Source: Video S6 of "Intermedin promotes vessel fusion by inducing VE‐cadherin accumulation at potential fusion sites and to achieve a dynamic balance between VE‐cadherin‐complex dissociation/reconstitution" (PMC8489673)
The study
The authors examine how the peptide intermedin affects blood vessel growth and the junction protein VE-cadherin (VEC), and whether the small GTPases Rab4 and Rab11 are involved. They use mice, zebrafish and cultured human umbilical vein endothelial cells (HUVECs).

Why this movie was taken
It belongs to a set comparing wild-type, constitutively active and dominant-negative Rab4 and Rab11. Living HUVECs were co-transfected with lentiviruses for mCherry-VEC (red) and an eGFP-tagged Rab (green); yellow means overlap. From the order in the text, this one should be the GTP-bound constitutively active Rab11 mutant (Q70L), but the caption does not say so; whether intermedin was added is also not stated. Single panel, inverted confocal microscope, one image every 15 s; recordings in the study lasted 30-60 min, but the span of this clip is not given. A printed label and arrow, "start at 0'0"", mark one spot in the first frame. No scale bar is visible.

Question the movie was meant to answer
How are the red and green signals arranged relative to each other, and what, if anything, do the labelled spots do over time with this Rab mutant?

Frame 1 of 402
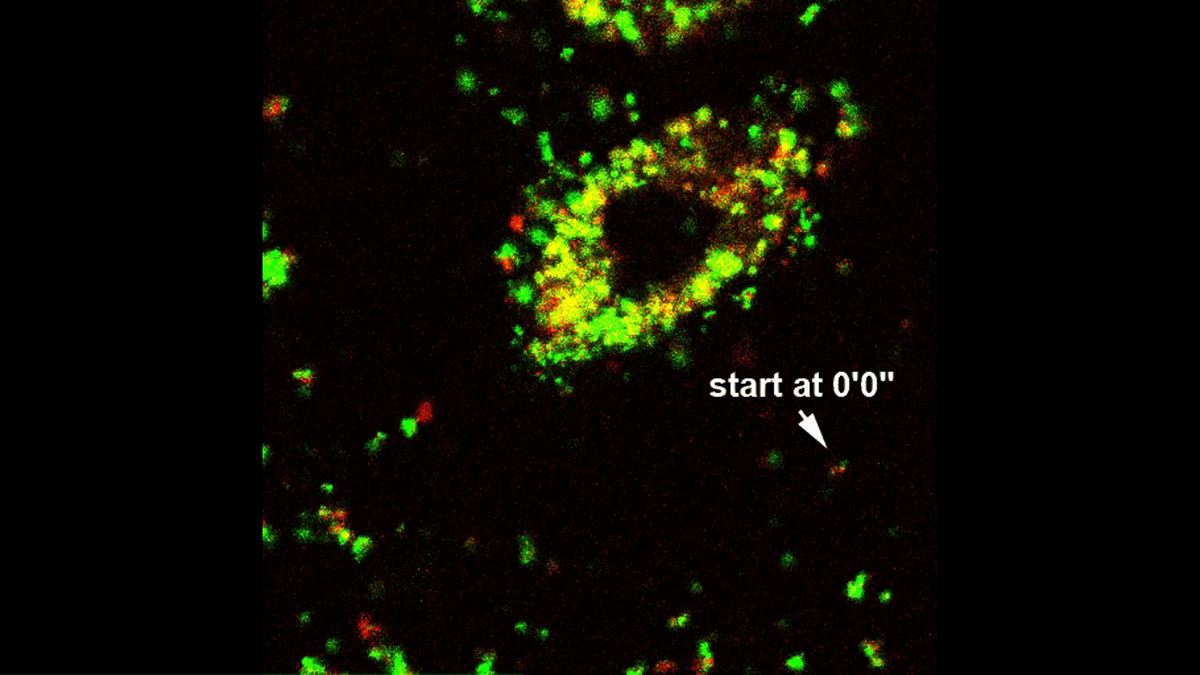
Endothelial cells hold the vessel wall together with VE-cadherin, which is continually taken in from junctions and then either degraded or returned. In other work, Rab11 in its GTP-bound form recruits motors and tethers to recycling endosomes, which gather near the nucleus and send carriers toward the plasma membrane. This HUVEC carries mCherry-VEC and an eGFP-Rab, probably Rab11 Q70L, which would stay GTP-loaded. The test is whether VEC travels with such a Rab, and whether the carriers move, fuse or deliver it.

At the start, the cell holds most of both proteins in a crowded endosomal collar around the unlabelled nucleus. The two signals coincide over much of this collar, densest along one side, so VEC probably occupies Rab-bearing compartments there, although packed vesicles closer than the resolution limit would also appear to overlap. Farther out, the Rab marks scattered puncta, many with little VEC, while a few VEC spots lie beside Rab spots or apart from them, so the association is partial. The arrowed spot is a small peripheral structure with VEC and Rab signals touching, possibly a carrier bearing cargo. No continuous VEC junction line is visible, perhaps because this optical plane misses it. One frame cannot show direction of transport.

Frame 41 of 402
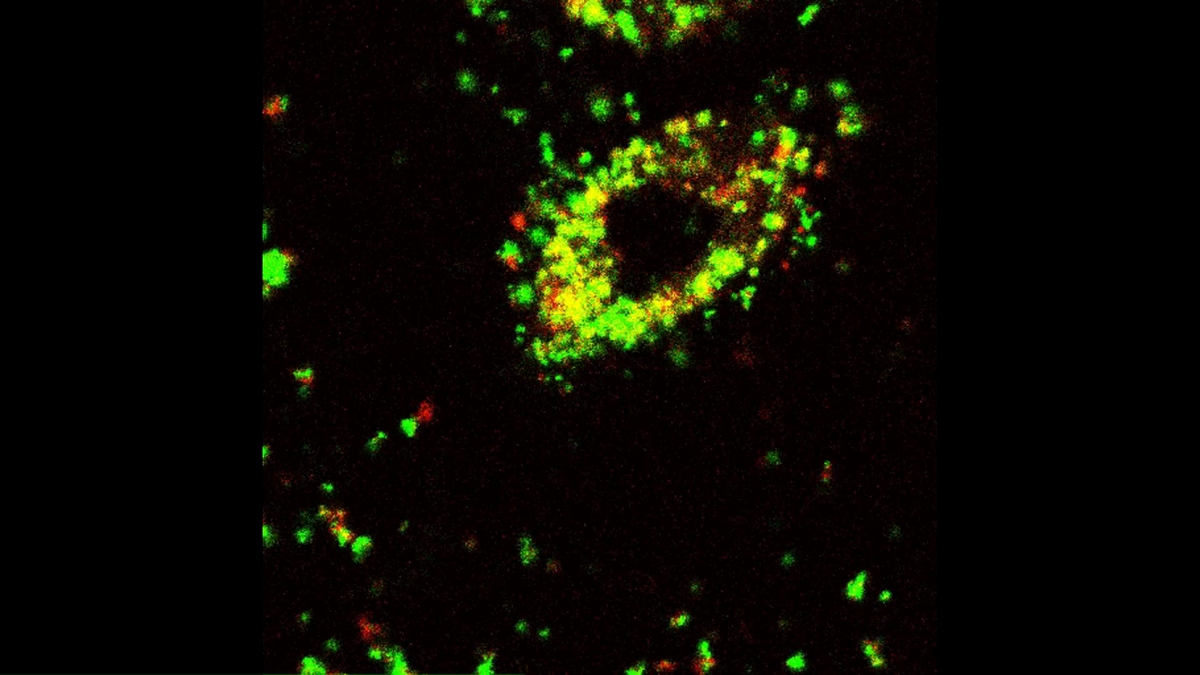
The arrowed carrier stays mobile while most of the endosomal system barely moves. After appearing unchanged while the opening label blinks, probably a held first image, the small VEC-Rab structure shifts slightly away from the perinuclear collar, fades almost out of view, then reappears. It ends close to its starting place, a little nearer the collar, with VEC and Rab still touching. If this is one structure throughout, it made a short excursion with a reversal rather than a directed run. That would fit brief motor-driven steps or loose confinement in the cytoplasm, and the fading probably reflects drift out of the focal plane. The sustained pairing makes chance overlap less likely, but nothing shows fusion or delivery to the membrane.

Elsewhere, the collar and most outlying Rab puncta hold position with only small jostling, and the VEC spots beside Rab spots neither merge nor separate. Most compartments are therefore probably tethered or idling, even if this Rab is GTP-locked.

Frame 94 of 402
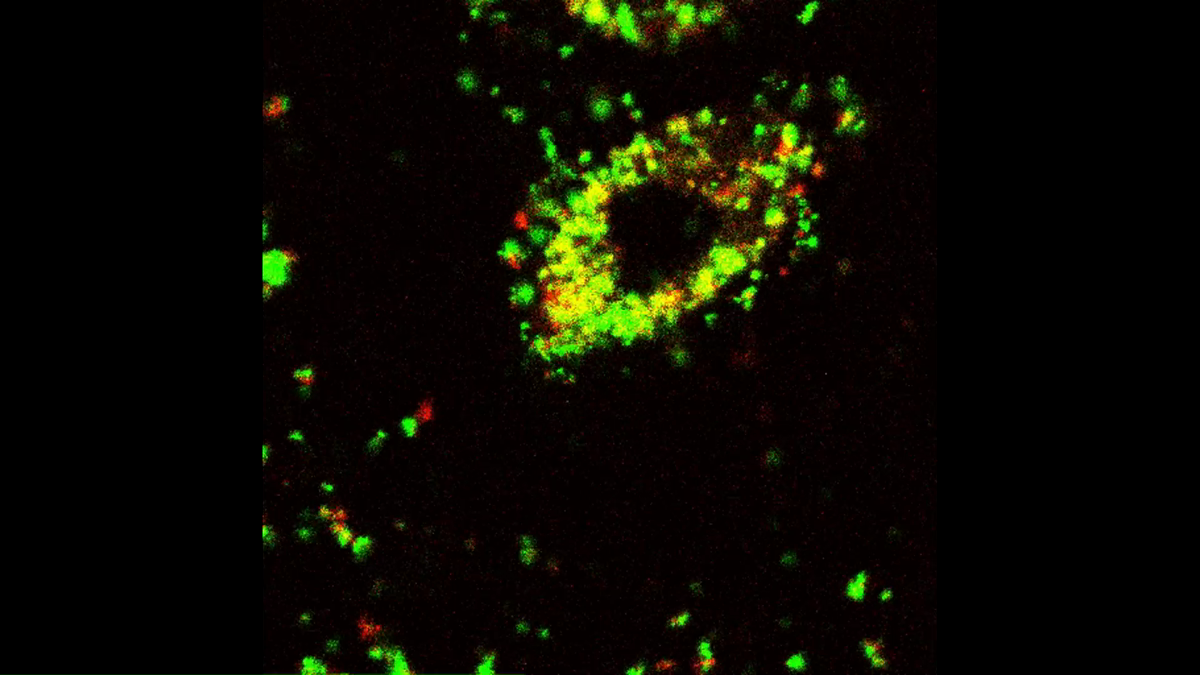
The marked carrier now runs inward, toward the perinuclear endosomal collar, and then turns back, so neither plain confinement nor one-way retrieval describes it. Up to frame 68 the VEC-Rab structure advances in zigzag steps, each about a fifth to two fifths of the nucleus's width between successive images, and covers about a third of its distance to the collar. It nearly vanishes at frame 74, reappears at much the same distance at 81, steps back outward by 88 and is lost again by 94, probably by leaving the focal plane. Its net gain is about a fifth of the way; no fusion is seen.

Along the way it stretches into a bent form with VEC in the middle and Rab at the ends, as if Rab caps a short tubule; motors pulling on the membrane could draw it out. Such large, reversing steps suggest motor-driven travel on microtubules. In other cells, FIP3 links Rab11 to dynein (cited in PMC3310825), and Rab11A endosomes use both dynein and kinesin (PMC6946661), so opposing motors could explain the turn, though no motor is labelled here.

Outlying puncta mostly stay put, so transport remains the exception.

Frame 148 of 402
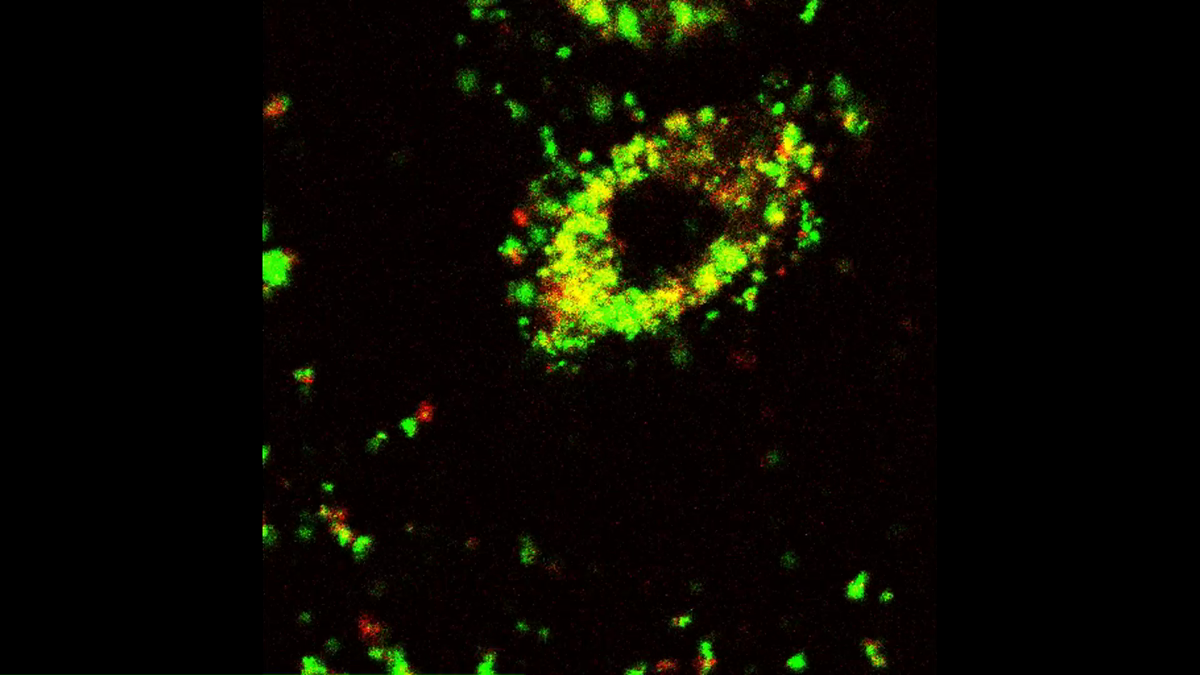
The cell now moves a Rab compartment outward at the collar tip farthest from its densest side. A Rab punctum with little visible VEC, almost still until then, slides away from the nucleus by about a quarter of the nucleus's width relative to the collar, mostly between frames 108 and 135, then slows. That stop-and-start run suggests brief motor pulling. Another small Rab punctum, far from the collar, steps farther away and drops from view after frame 108.

The nucleus and the whole collar also shift together, by roughly a twentieth of the nucleus's width, toward the neighbouring cell whose collar lies at the edge of the field. Most distant puncta hold still, so this isn't drift of the whole field. It is probably nuclear repositioning or slow movement of the cell body, with the endosomes carried along.

The marked carrier does not recover its clear VEC-Rab form. A faint, VEC-richer spot shows briefly near frame 128 between other outlying puncta and the collar, but nothing links it to that carrier, whose fate stays open. Most outlying VEC-Rab pairs stay side by side without merging, including a bright VEC spot touching a Rab punctum midway to the periphery, so they are probably tethered neighbours or subdomains of one endosome.

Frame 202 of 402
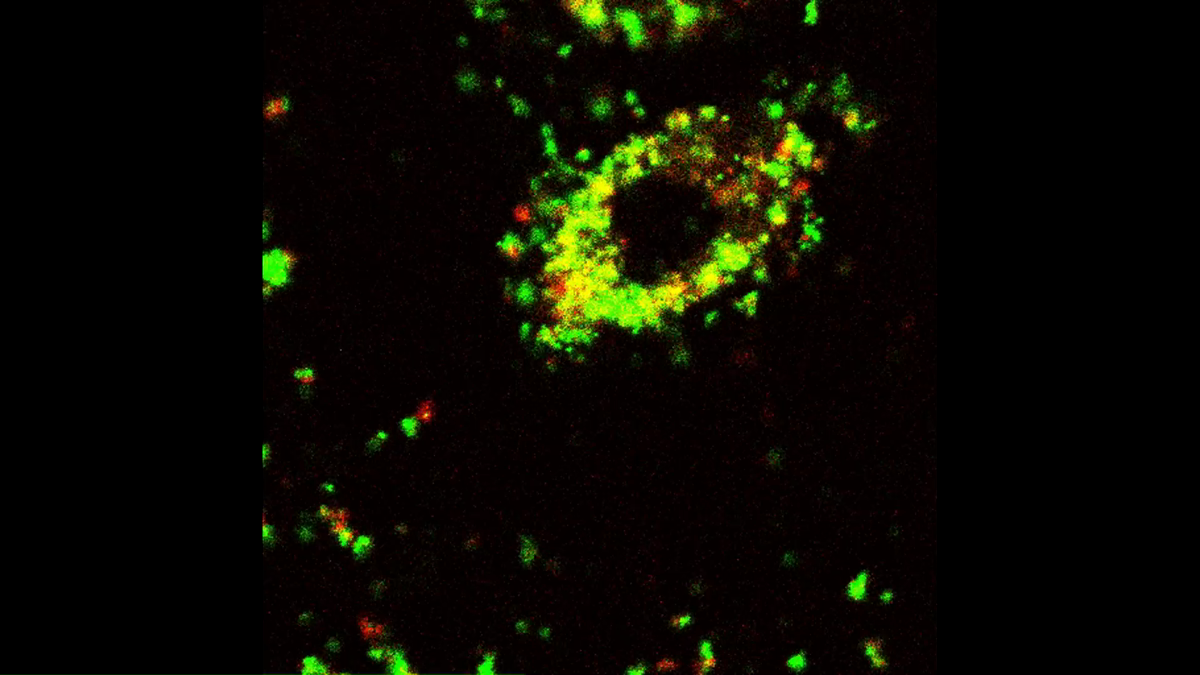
The cell keeps gliding its nucleus and endosomal collar together, slowly, while transport of single compartments is quiet. Nucleus and collar shift by about a thirtieth of the nucleus's width in the same direction as before, toward the neighbouring cell, so the endosomes appear to ride with the nucleus and its surrounding cytoskeleton. The Rab punctum at the collar's far tip holds the position it had reached, and no structure resembling the marked carrier returns, so that carrier's fate is unresolved. The outlying pairs, including the VEC spot touching a Rab punctum midway to the periphery, neither fuse nor part, which makes stable tethering or separate domains on one endosome more likely than chance encounters.

Across the nucleus from the densest part of the collar, VEC remains as a dim, grainy haze with relatively little Rab. This is probably VEC in another compartment, such as the ER or Golgi making new protein, though out-of-focus endosomes could look similar. Persistent overlap in the collar fits VEC being held in Rab-bearing compartments, but static overlap cannot distinguish retention from balanced entry and exit.

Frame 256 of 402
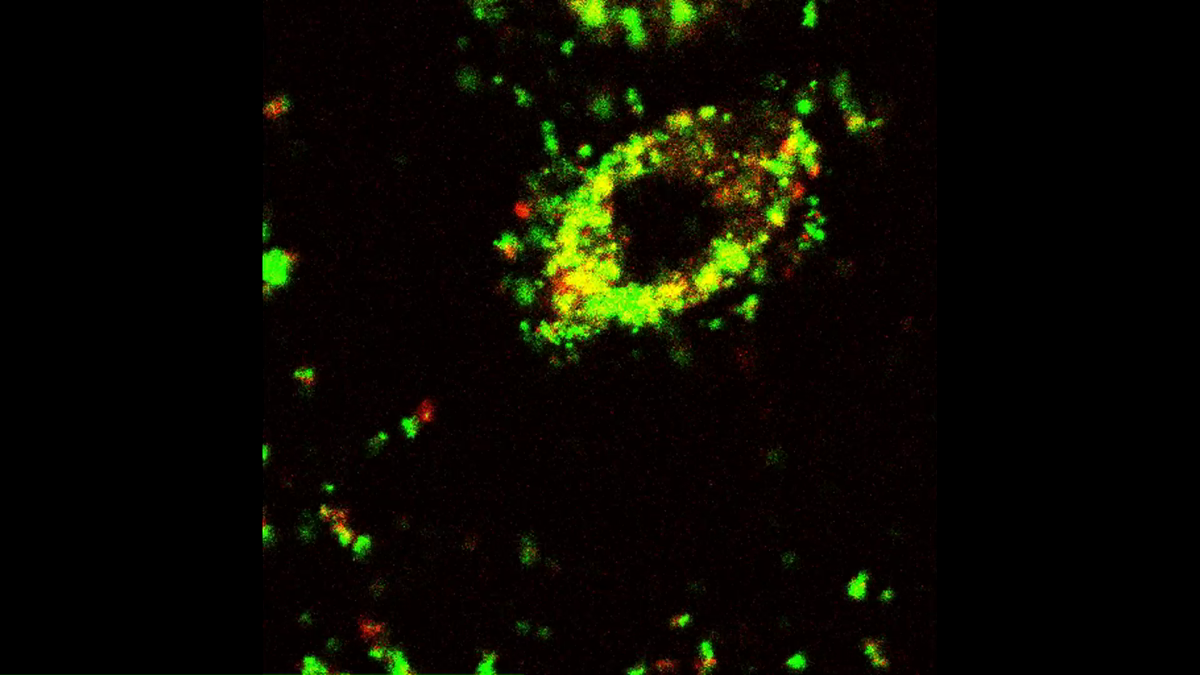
The cell again moves the Rab compartment at the collar's far tip outward. The Rab punctum, with little visible VEC, slides away from the collar in uneven steps between frames 202 and 242, covering over a quarter of the nucleus's width, then stops and slips back slightly. This second run after a pause fits intermittent motor pulling, or release and recapture by a tether. The punctum stays near the collar and shows no fusion with the plasma membrane, so it isn't evidence of VEC delivery.

The nucleus and collar continue their slow shared shift toward the neighbouring cell, and the VEC spot beside the collar's densest side goes with them. Two small structures just below the collar, one Rab-rich and one carrying both proteins, do not follow; they slip slightly the other way, so the gap between them and the collar widens. These endosomes are therefore probably attached to a different part of the cytoskeleton from those riding with the nucleus.

The collar keeps its VEC-Rab overlap, and the outlying pairs neither merge nor separate. The originally marked carrier remains unidentifiable. If this Rab is GTP-locked, movement still appears to depend on local motors or tethers, not on the nucleotide state alone.

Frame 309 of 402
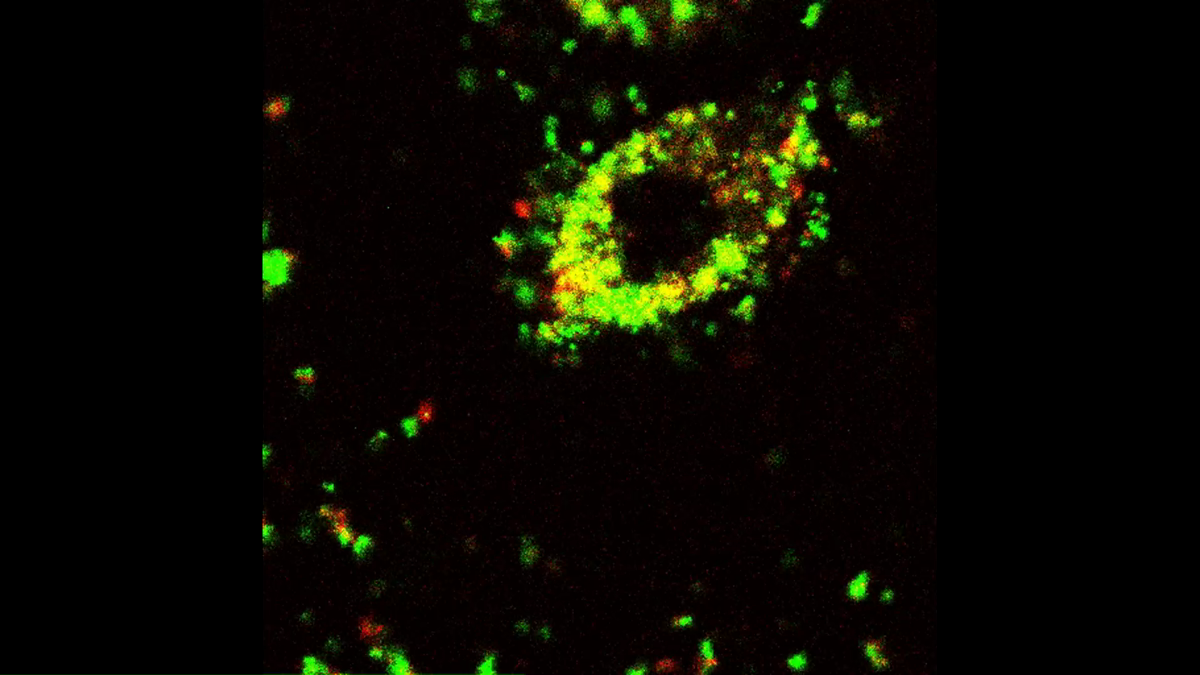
The cell makes few new transport moves in this interval, and those it makes are at the collar tip farthest from its densest side. There, the Rab punctum that had been running outward nearly stalls, then nudges slightly farther late in the interval. A neighbouring VEC-rich spot also shifts outward, mostly late on, while the adjoining VEC-Rab cluster is rearranged into a narrower column. This shared movement may reflect local pulling or a shift in the cytoskeleton holding these endosomes. They remain beside the collar, so nothing shows delivery to the membrane. The nucleus and collar still creep together toward the neighbouring cell.

Within the VEC-rich haze across the nucleus, a Rab punctum that had slowly dimmed regains its earlier brightness near frame 269 and keeps it. It is probably returning to focus, though it could be regaining Rab; the surrounding VEC neither clears nor visibly gathers onto it. Elsewhere, the collar's overlap and the outlying VEC-Rab pairs persist without clear fusion or separation, and the marked carrier remains unidentifiable. If this Rab is GTP-locked, stable VEC association still does not ensure sustained transport.

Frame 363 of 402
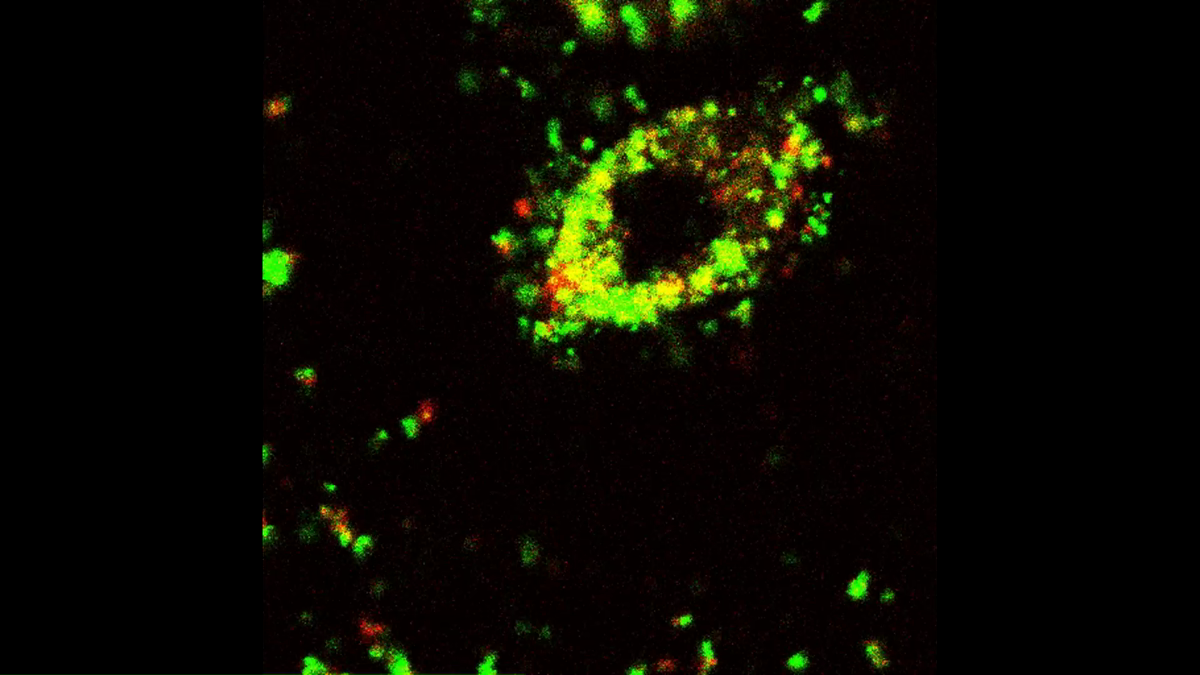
The cell again shows a VEC-rich zone at the outer edge of the collar's densest side. This edge was VEC-rich in earlier minutes and then faded; now VEC rises there by roughly a third from about frame 323 while Rab hardly changes, and the VEC-dominated area grows by about half. Because the zone waxes and wanes in place while Rab stays level, a VEC-rich compartment moving in and out of focus is the simplest reading. Accumulation of VEC sorted away from Rab is possible, but no carrier buds off this patch.

At the far tip, endosomes stay nearly still until frame 343, when the leading Rab punctum begins to step outward. Near frame 356 the VEC-Rab column beside it shortens, and a small point carrying both proteins is left standing apart from its end. This may be fission of an elongated endosome, or two touching endosomes pulled apart. The punctum remains beside the collar and the new point stays near the column, so VEC delivery is not shown.

The Rab punctum within the VEC haze persists, and the outlying pairs still neither merge nor part. The marked carrier cannot be identified. Stable overlap therefore coexists with local reshuffling, even if this Rab is GTP-locked.

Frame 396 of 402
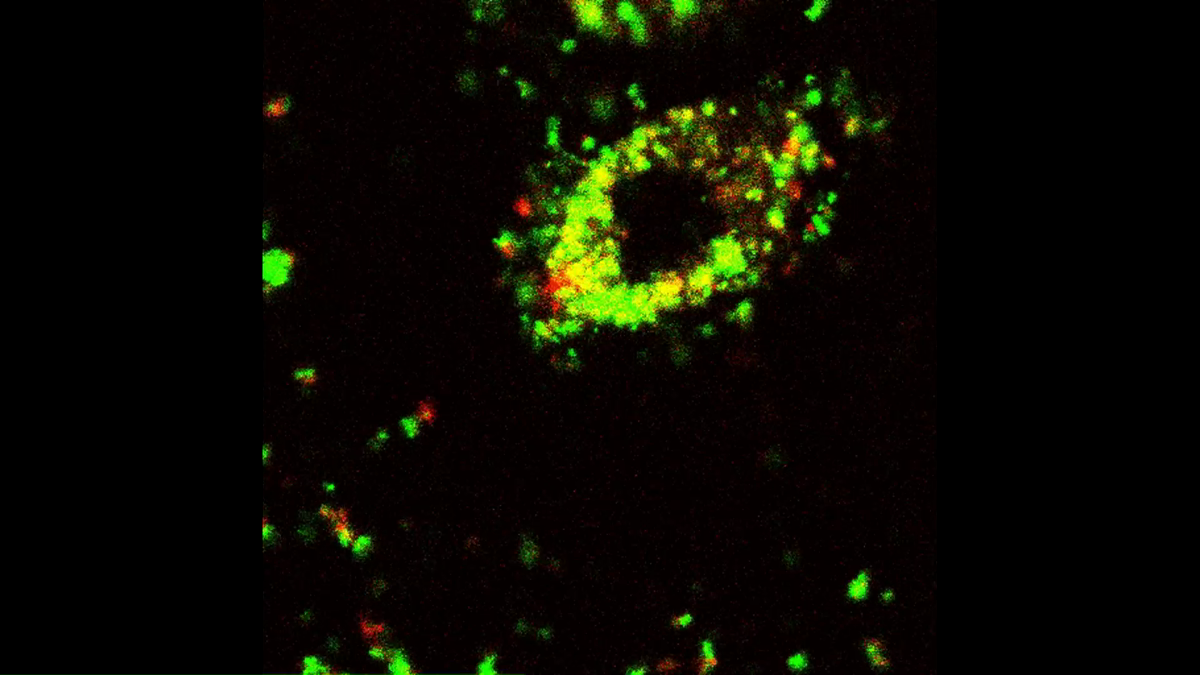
The cell partly reverses the late movement at the collar's far tip while the rest of its recycling system stays in place. The leading Rab punctum holds its outward position at first, then steps back slightly toward the collar midway through the interval and stays there. The small VEC-Rab point that had parted from the end of the neighbouring column remains apart, dimming only briefly near frame 376, and neither rejoins the column nor travels away. So the separation lasts, but it has produced no outgoing carrier. The punctum's reversal argues against committed outward transport and fits elastic tethering, opposing motors or a shifting cytoskeleton.

The VEC-rich patch on the collar's densest side persists without spreading further or budding, so it looks more like a stable VEC-rich compartment than cargo being sorted into a departing carrier. The Rab punctum in the VEC haze and the outlying VEC-Rab pairs also persist. The marked carrier is still unidentifiable, so its trip has no visible endpoint. If this Rab is GTP-locked, VEC remains widely associated with it, but delivery to the membrane is not shown.

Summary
Endothelial cells take VE-cadherin (VEC) in from junctions and either degrade it or return it. In other HUVEC work, Rab11 carries VEC back to junctions (PMC6035189). The clip holds each image for several frames: its 402 frames are 58 images, about 14 minutes at 15 s each.

Throughout, this HUVEC holds most VEC and Rab in an overlapping perinuclear collar, with scattered Rab puncta outside it. Between frames 1 and 41 the arrowed VEC-Rab structure makes a short excursion and returns. By 68 it has zigzagged inward about a third of the way to the collar; it then steps back outward by 88 and disappears by 94, probably out of focus. It is never identified again. Over the whole clip the nucleus and collar glide together, by nearly a fifth of the nucleus's width, toward a neighbouring cell, while most distant puncta stay put. A Rab punctum at the collar's far tip runs outward between 94 and 148, again between 202 and 242, and once more between 343 and 363, then slips partly back by 396. Beside it, a small VEC-Rab point parts from a column of endosomes near 356. No clear fusion or membrane delivery is seen.

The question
The movie answers it partly. VEC and Rab overlap widely in the collar from frame 1 to 396, while about half of the outlying puncta carry mainly Rab and some VEC spots touch Rab spots without merging. The labelled structure keeps VEC and Rab together whenever it is clearly visible, wanders locally, moves inward by uneven steps and turns back, all in under 3 minutes. So VEC can probably travel with this Rab, at least in one carrier, but its endpoint is unknown. The movie cannot show what GTP-locking does: the mutant's identity is inferred, there is no control within it, and no junction is visible where delivery could be judged. Two other clips of the series also show mostly parked puncta with a few travellers, so that mix alone doesn't identify a mutant effect.

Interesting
First, the nucleus and collar move as one, steadily, and the collar's trailing edge moves farther than its leading edge, so the collar also tightens a little. This could be nuclear repositioning or slow cell migration, with endosomes tethered near the nucleus; I am confident of the movement, unsure of the cause. Two small endosomes just behind the collar slip the other way, so not all are tethered to the same structure. Label the nucleus, plasma membrane and microtubules, image in 3D, and inhibit dynein or actomyosin.

Second, several outlying VEC spots sit beside Rab puncta from 1 to 396. They may be tethered organelles or separate domains of one endosome. The travelling carrier, with VEC in the middle and Rab at its ends in several images, favours domains. I am confident of the persistence, not the structure. Super-resolution or correlative electron microscopy, with EEA1 and LAMP1 markers, would distinguish these.

Third, the VEC-rich patch at the collar's densest side is prominent in the early minutes, fades by about 229 and returns between 323 and 363, with Rab nearly level during the return. It could be a compartment passing through focus, or VEC sorted away from Rab, perhaps toward degradation. My confidence in sorting is low. Z-stacks, a lysosome marker and photoconvertible VEC would test it.

